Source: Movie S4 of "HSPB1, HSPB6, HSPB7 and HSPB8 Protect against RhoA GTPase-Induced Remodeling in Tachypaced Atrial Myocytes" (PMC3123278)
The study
The authors use HL-1 cells, a mouse atrial myocyte line, as a culture model of the fast beating in atrial fibrillation. Cells are electrically paced at 4 Hz (tachypacing) or at 1 Hz (control). The authors overexpress each of the ten human small heat shock proteins (HSPB1 to HSPB10) in turn and examine calcium transients, actin and RhoA signalling.

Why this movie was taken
It is one of a series with one HSPB member per movie. These cells were transfected with HSPB2 and had already been tachypaced at 4 Hz for 8 hours. They are loaded with the calcium dye Fluo-4 (green, brighter when calcium rises). According to the methods, live recording was done during 1 Hz stimulation at 37°C, on a spinning-disk confocal with a 40x objective. Single panel, 200 frames, no printed clock or scale bar. The caption gives 2 ms between images; whether this matches the file's frame spacing is unsure.

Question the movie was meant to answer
What are the calcium transients like in HSPB2-overexpressing myocytes after 8 hours of tachypacing?

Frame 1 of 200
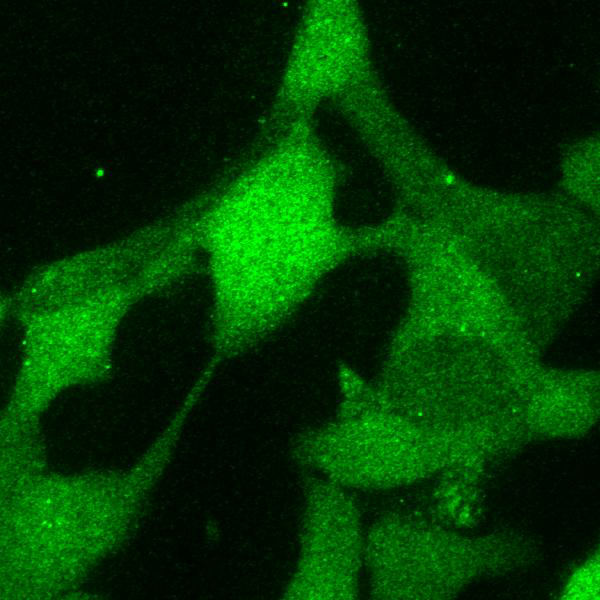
These HL-1 atrial myocytes form a loose network, their bodies touching or linked by thin processes, with bare gaps between them. In such cells each action potential opens L-type calcium channels, and the entering calcium triggers ryanodine receptors to release much more from the sarcoplasmic reticulum. SERCA then pumps calcium back into the store and the sodium-calcium exchanger expels the rest, so Fluo-4 should brighten and fade with every beat. Gap junctions can pass excitation between neighbours, although the pacing field can also excite each cell directly. In other work on this model, tachypacing shrinks these transients and HSPB1 counters the loss [PMC5465041]. The experiment asks whether extra HSPB2 preserves them after 8 hours at 4 Hz, read out at 1 Hz.

The myocytes hold a moderate, diffuse Fluo-4 signal with no calcium wavefront or local release site evident. One frame cannot place them in the beat: a signal spread evenly through each cell fits rest, and equally the top or the fall of a whole-cell transient. The central polygonal cell outshines its thin, spread neighbours, but Fluo-4 is a single-wavelength dye, so this may reflect thickness or dye loading rather than higher resting calcium. HSPB2 itself is not visible, so we cannot tell which cells express it. The informative measure will be each cell's change from its own baseline.

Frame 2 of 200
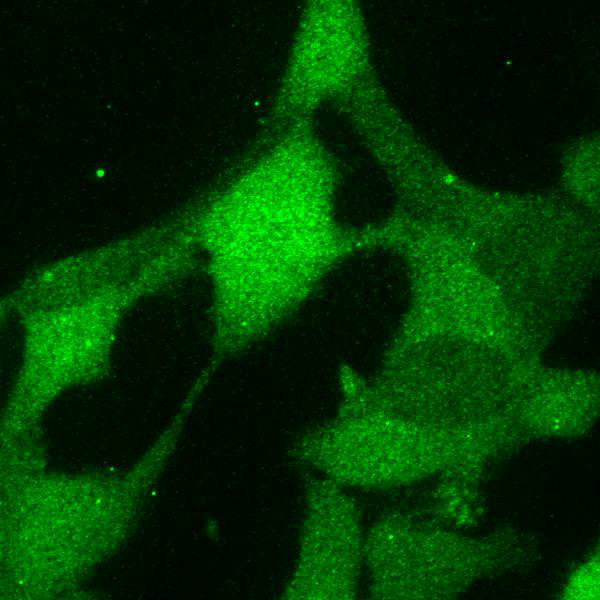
The myocytes begin no new calcium transient over this single frame step. No release site lights up, and no front crosses a cell body or passes along a process to a neighbour. That does not make this rest: release by ryanodine receptors fills a myocyte quickly and clearance is slower, so a cell near the top of a transient would also look diffuse and nearly unchanged from one frame to the next.

The central cell is about 6% dimmer, but its neighbours and even the cell-free background dim with it. A drop shared by everything in view is illumination flicker rather than SERCA and the sodium-calcium exchanger clearing calcium. The tiny points that come and go are also found over the bare gaps, so they should not be read as calcium sparks. These two frames cannot serve as a resting baseline and say nothing yet about whether HSPB2 preserves the transients.

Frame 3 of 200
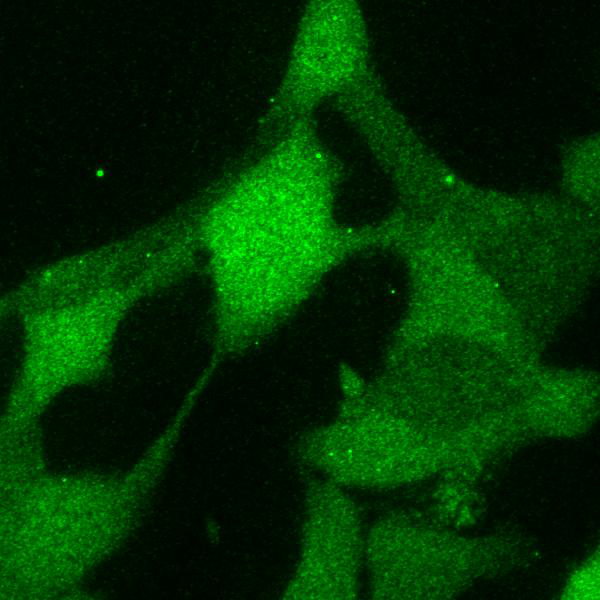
Some myocytes are probably already clearing calcium. All the cells look dimmer than in the first frame, and most of that 10 to 15% drop is flicker shared with the whole field. Beyond it, the spur on the lower cell group and the small cell at that group's far right have each lost a further 7% or so of their Fluo-4, and the wedge-shaped cell across the bridge about 3%, while the central cell has lost nothing measurable. A loss that differs between cells cannot come from the lamp, and it fits SERCA and the sodium-calcium exchanger lowering calcium after an earlier release, although three frames make it tentative.

No cell shows an upstroke, and no front passes through the bridge. The spur's outline therefore changes mainly because its calcium signal changes, with no need for contraction or relaxation. New bright points again appear over bare gaps as well as cells, so they are not sparks. HSPB2's effect remains untested until a complete beat appears.

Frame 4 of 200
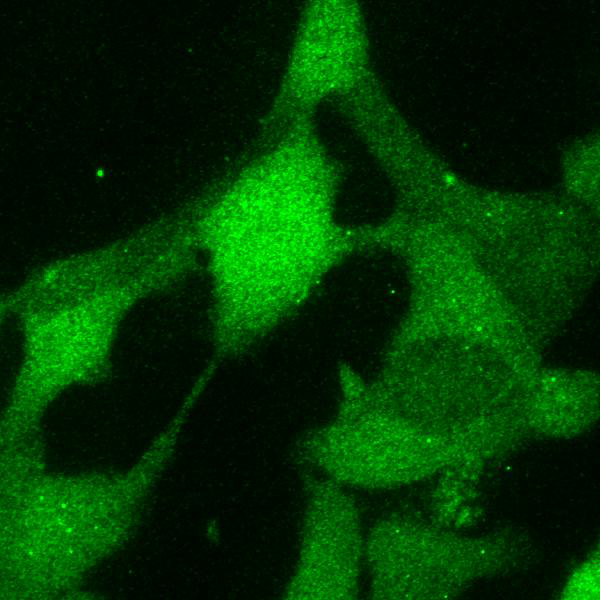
Several myocytes are still lowering their calcium, and none begins a new transient. Every cell looks roughly 7 to 13% brighter than a frame ago, the central cell and its neighbours alike, so this is the shared flicker swinging back and not the foot of ryanodine-receptor release. With that common swing set aside, the spur on the lower group has lost about 12% of its Fluo-4 since the first frame, the far-right cell about 8% and the wedge-shaped cell about 6%. The central cell is within a few per cent of where it began.

A fall that continues in the same cells strengthens the idea that SERCA and the sodium-calcium exchanger are clearing calcium released before the movie began. The spur looks different chiefly because it is fading faster than the cell beneath it. The fine points have mostly appeared in new places, so they still do not qualify as calcium sparks. HSPB2's effect cannot be judged until the fall ends and the next beat arrives.

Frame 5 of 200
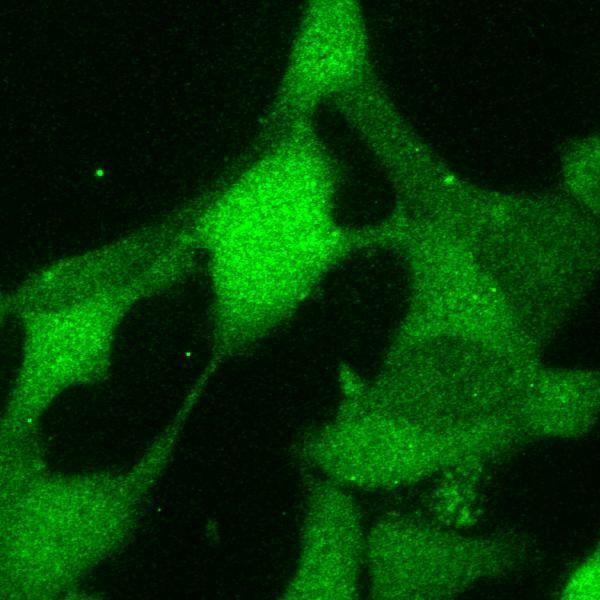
The myocytes are probably in the falling phase of a calcium transient, rather than silent. Nearly every cell brightens a little from the last frame, but in step with the field-wide flicker. Underneath it, since the first frame the spur and the far-right cell have lost about 12% of their Fluo-4 and the wedge-shaped cell about 6%. The central cell's loss is only about 4%, close to frame-to-frame noise. No cell shows an upstroke, so this is clearance by SERCA and the sodium-calcium exchanger without new release.

Cells and their parts already differ in how quickly their signal falls, the spur faster than the body below it. If frames were really 2 ms apart, the spur would have lost an eighth of its signal in 8 ms, unusually quick for calcium clearance, so the true spacing may be longer. The start and size of this transient were missed, so HSPB2's effect remains unanswered.

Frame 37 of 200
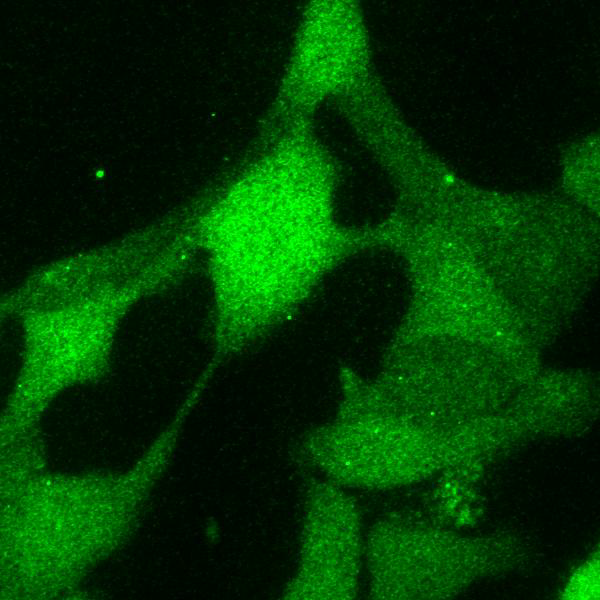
The myocytes have finished one transient and fired another. Fluo-4 declined until about frame 27, the wedge-shaped and oval cells ending about 30% below where they began. Near frame 29 the whole network then brightened almost together, most of the rise taking three to four frames, with a peak around frames 31 to 33. At frame 37 the cells are early in the next fall. A steep rise and slower fade fit ryanodine-receptor release followed by clearance through SERCA and the sodium-calcium exchanger. No front crosses the bridge, so the pacing field probably excites the cells directly, though fast conduction could look the same. A decline lasting some 26 frames would take only about 50 ms at 2 ms per frame, too short for a calcium transient, so that spacing is doubtful.

The small cell at the far right of the lower group behaves differently. It lost nearly half its signal by frame 27, rose only weakly with the others, and is dim again at frame 37. It kept its position, so it probably entered the movie with unusually high calcium, perhaps from a larger or extra release, and has been clearing it since; a change in focus or thickness could contribute. Its weak response at frame 29 was in step with its neighbours.

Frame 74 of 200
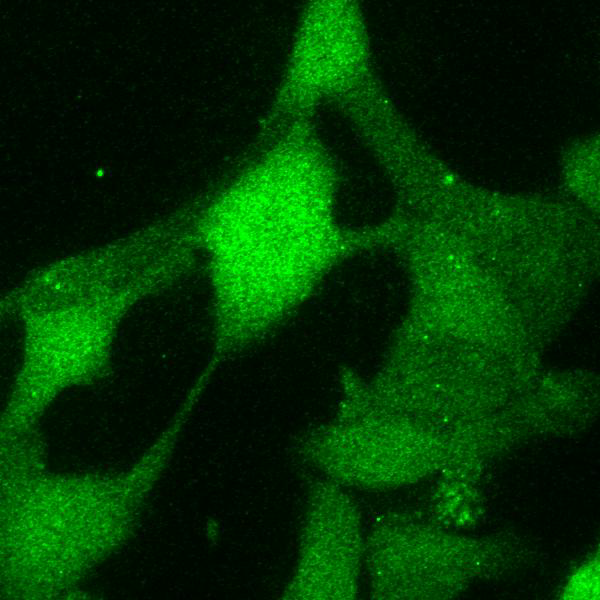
The myocytes have completed a second full beat and are partway down from it. Fluo-4 fell to a trough around frame 56, rose steeply again near frame 59, peaked around frame 62, and at frame 74 is about half cleared in the wedge-shaped and oval cells. That explains why the border between the wedge-shaped cell and the darker cell below it fades: the first empties its calcium while the second changes little. The two upstrokes are 30 frames apart. If each answers a 1 Hz stimulus, frames are about 33 ms apart, and the captioned 2 ms would imply some 17 beats per second.

The rise again comes throughout each cell and almost together across the network, to about 1.4 to 1.5 times rest in the wedge-shaped and oval cells but only about 1.1 times in the central cell. The far-right cell now responds in step, by about 20%, from a level that finally settled near frame 52, so its early high signal was a single excess on top of the beats.

The faint four-frame waver is about equal in every cell and in non-beating debris, so it is illumination flicker. HSPB2's effect needs comparison with controls.

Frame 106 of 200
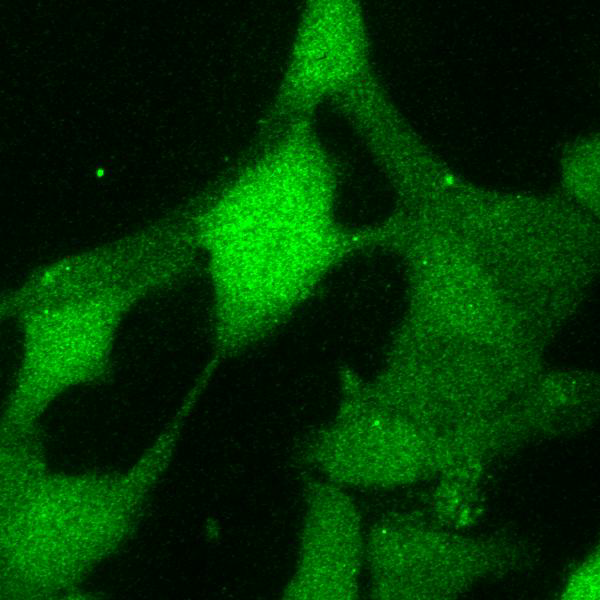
The myocytes have fired a third regular beat. Fluo-4 sank to a trough near frame 86, rose within three to four frames around frame 89, peaked near frame 92, and at frame 106 has fallen more than halfway back in the wedge-shaped and oval cells. The interval is again about 30 frames, so the cells follow one stimulus per second if frames are 33 ms apart. The peak and trough almost match those of the previous beat, which means SERCA and the sodium-calcium exchanger remove about as much calcium as each beat delivers.

The rise stays whole-cell, with no front crossing the bridge. Its size differs between places: the oval cell gains about 45% over rest, the central cell about 11%, and the spur nearly doubles. The central cell's two-to-three-frame dips and recoveries are not its beats; they belong to flicker shared by non-beating debris.

The oval cell's edge lies within about a pixel of its place at frame 74, so its shape gives no sign of contraction; its changing appearance follows its calcium signal. Without a control, HSPB2's benefit remains unproven.

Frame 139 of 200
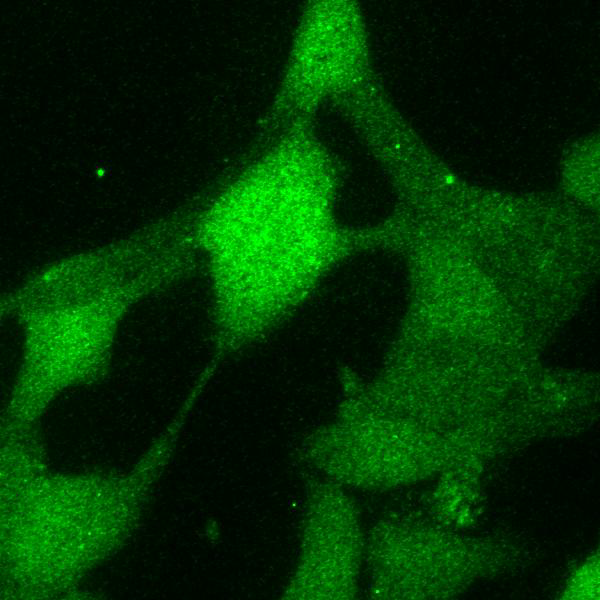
The myocytes have made a fourth beat without loss of rhythm or size. Fluo-4 reached its trough near frame 116, rose around frame 119, peaked near frame 123, and at frame 139 is about three-quarters cleared in the oval cell and about 70% cleared in the wedge-shaped one. Ryanodine receptors therefore still release calcium once per cycle, and SERCA with the sodium-calcium exchanger return it to a similar resting level. The slow fall occupies most of the cycle, so these cells have only a brief rest before the next stimulus. The central cell's quick dip and recovery is flicker, which the bright speck and the debris share.

The oval cell keeps its length, and its blending with its neighbour follows the loss of calcium signal.

One cell behaves differently: the very bright one cut off by the lower right corner shows no clear beat and has dimmed by about 13% since frame 106. Slow calcium removal, dye loss or a change in focus could do this, and only a fragment of the cell is visible. HSPB2-transfected cells still cycle calcium regularly, but preservation by HSPB2 cannot be shown from this movie alone.

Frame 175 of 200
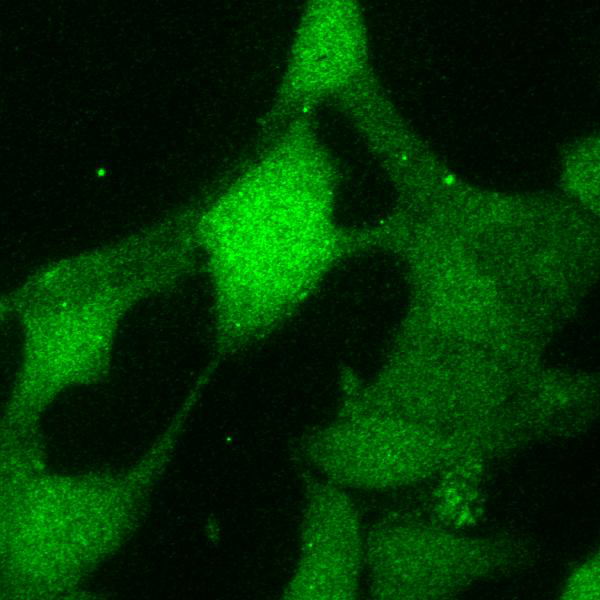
The myocytes have completed a fifth beat and stand at rest just before the next. Fluo-4 rose steeply near frame 149 and peaked around frame 152, then faded for more than 20 frames. By frame 175 the wedge-shaped and oval cells are near their lowest level, so their outlines soften against darker neighbours. The cell left of the central one has also dimmed to its trough, about 20% below its peak, as SERCA and the sodium-calcium exchanger cleared the beat. The central cell dims much less, only because its own transient is small, about 10% over rest. The near-symmetrical dip over four frames in the central cell is flicker and carries no calcium kinetics.

Most cells return to nearly the same trough as in the previous beat, which argues against progressive calcium loading in them. The bright cell in the corner is an exception: without beating, it has lost a further fifth of its signal since frame 139. Its edge has not clearly pulled back, so calcium removal, dye leak or a focus change are likelier than retraction. None of this can be credited to HSPB2 without the controls.

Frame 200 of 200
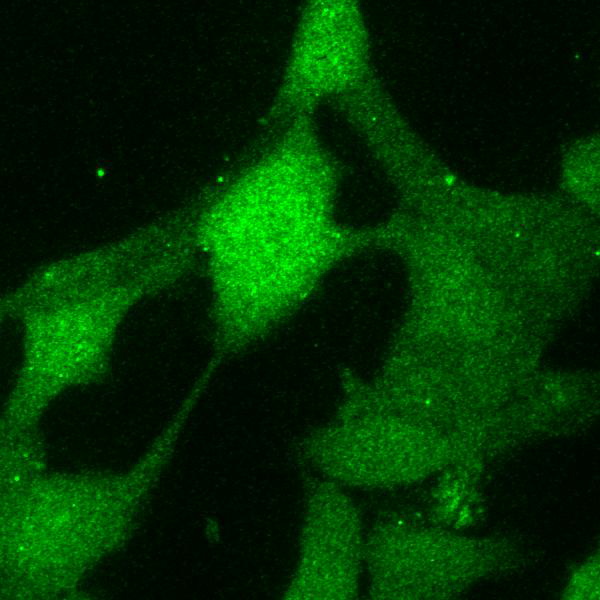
The myocytes end the movie partway down from a sixth regular beat. Fluo-4 rose throughout the network near frame 179, peaked around frame 183, and by frame 200 has fallen about 70 to 80% of the way back in the wedge-shaped and oval cells. The cell left of the central one is brighter than at frame 175 because that frame caught its trough and this one is still on the falling limb. The central cell's drop and recovery over the last few frames is flicker, not a beat.

Six upstrokes, 29 to 31 frames apart, show no missed or alternating beat. Within each, different cells reach half-rise within about one and a half frames, roughly 50 ms if the stimulus is 1 Hz, so excitation is nearly simultaneous. The transients are modest, from about 1.1 times rest in the central cell to 1.4 to 1.5 in the wedge-shaped and oval cells and about 2 in the spur.

The corner cell has lost about 43% of its starting signal without beating, for reasons this movie cannot show. Small, slowly fading transients would fit tachypacing having weakened calcium release with little protection from HSPB2, but only unprotected tachypaced and 1 Hz controls can test that.

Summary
These HL-1 myocytes make regular calcium transients throughout the movie. Fluo-4 rises together across almost the whole network near frames 29, 59, 89, 119, 149 and 179, taking about three to four frames for most of the rise, then fades over more than 20 frames. This fits ryanodine-receptor release followed by clearance through SERCA and the sodium-calcium exchanger. Different cells reach half-rise within about one and a half frames of each other.

The period is 30 frames. The 1 Hz control movie has the same period, so if each rise answers a 1 Hz stimulus, frames are about 33 ms apart and the movie lasts about 6.6 s. The captioned 2 ms would mean about 17 beats per second, which is implausible.

Frames 1 to 5 catch the top and early fall of a beat. Frame 37 is early in a fall, frames 74, 106, 139 and 200 are progressively later, and frame 175 is at a trough. The four-frame ripple is illumination flicker, because non-beating debris shows it equally. No outline change needs contraction to explain it.

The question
Largely answered for this one field. After 8 hours of tachypacing, these HSPB2-transfected cells still follow every stimulus, but their transients are small and slow. The typical peak is about 1.2 times rest and the width at half height about 0.43 s. By the same measure the 1 Hz control reaches about 2.5 times rest with a width near 0.28 s, and unprotected tachypaced cells about 1.3 times and 0.47 s. The HSPB1 and HSPB6 movies reach about 1.6 times and 0.29 s.

So HSPB2 shows no visible rescue here, while HSPB1 and HSPB6 look partly protected. A review by the same research group lists HSPB1, HSPB6, HSPB7 and HSPB8 as protective in this model, without HSPB2 [PMC5465041]. This remains one field per condition: dye loading, out-of-focus haze and unknown transfection all affect the ratio, so it is not a population result.

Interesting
Transient size differs within and between cells: about 1.1 times rest in the thick central cell, 1.4 to 1.5 in the wedge-shaped and oval cells, about 1.65 in a thin process left of the central cell, and about 2 in the spur, which also fades sooner than the oval cell. A thin process has more membrane per volume, so calcium entry and the exchanger could act faster there. Thick bodies may also carry more steady dye signal, which dilutes the ratio; display saturation is too slight to explain it. Moderately sure of the pattern, low confidence in the cause; fitting decays with and without exchanger block would test it.

The small cell at the far right begins more than twice as bright as its later rest and takes about 50 frames to settle, yet it then beats weakly in step with the others. It did not miss a beat; it may have had an extra or unusually large release before the movie. Low confidence, since focus could contribute; a longer recording and caffeine to test store content would help.

The bright cell at the lower right corner shows no clear beat and loses about 43% of its signal, mostly after frame 100. It may be a damaged cell that is leaking dye, or one removing a high calcium load. Low confidence, because only its edge is in view; a viability dye would separate these.

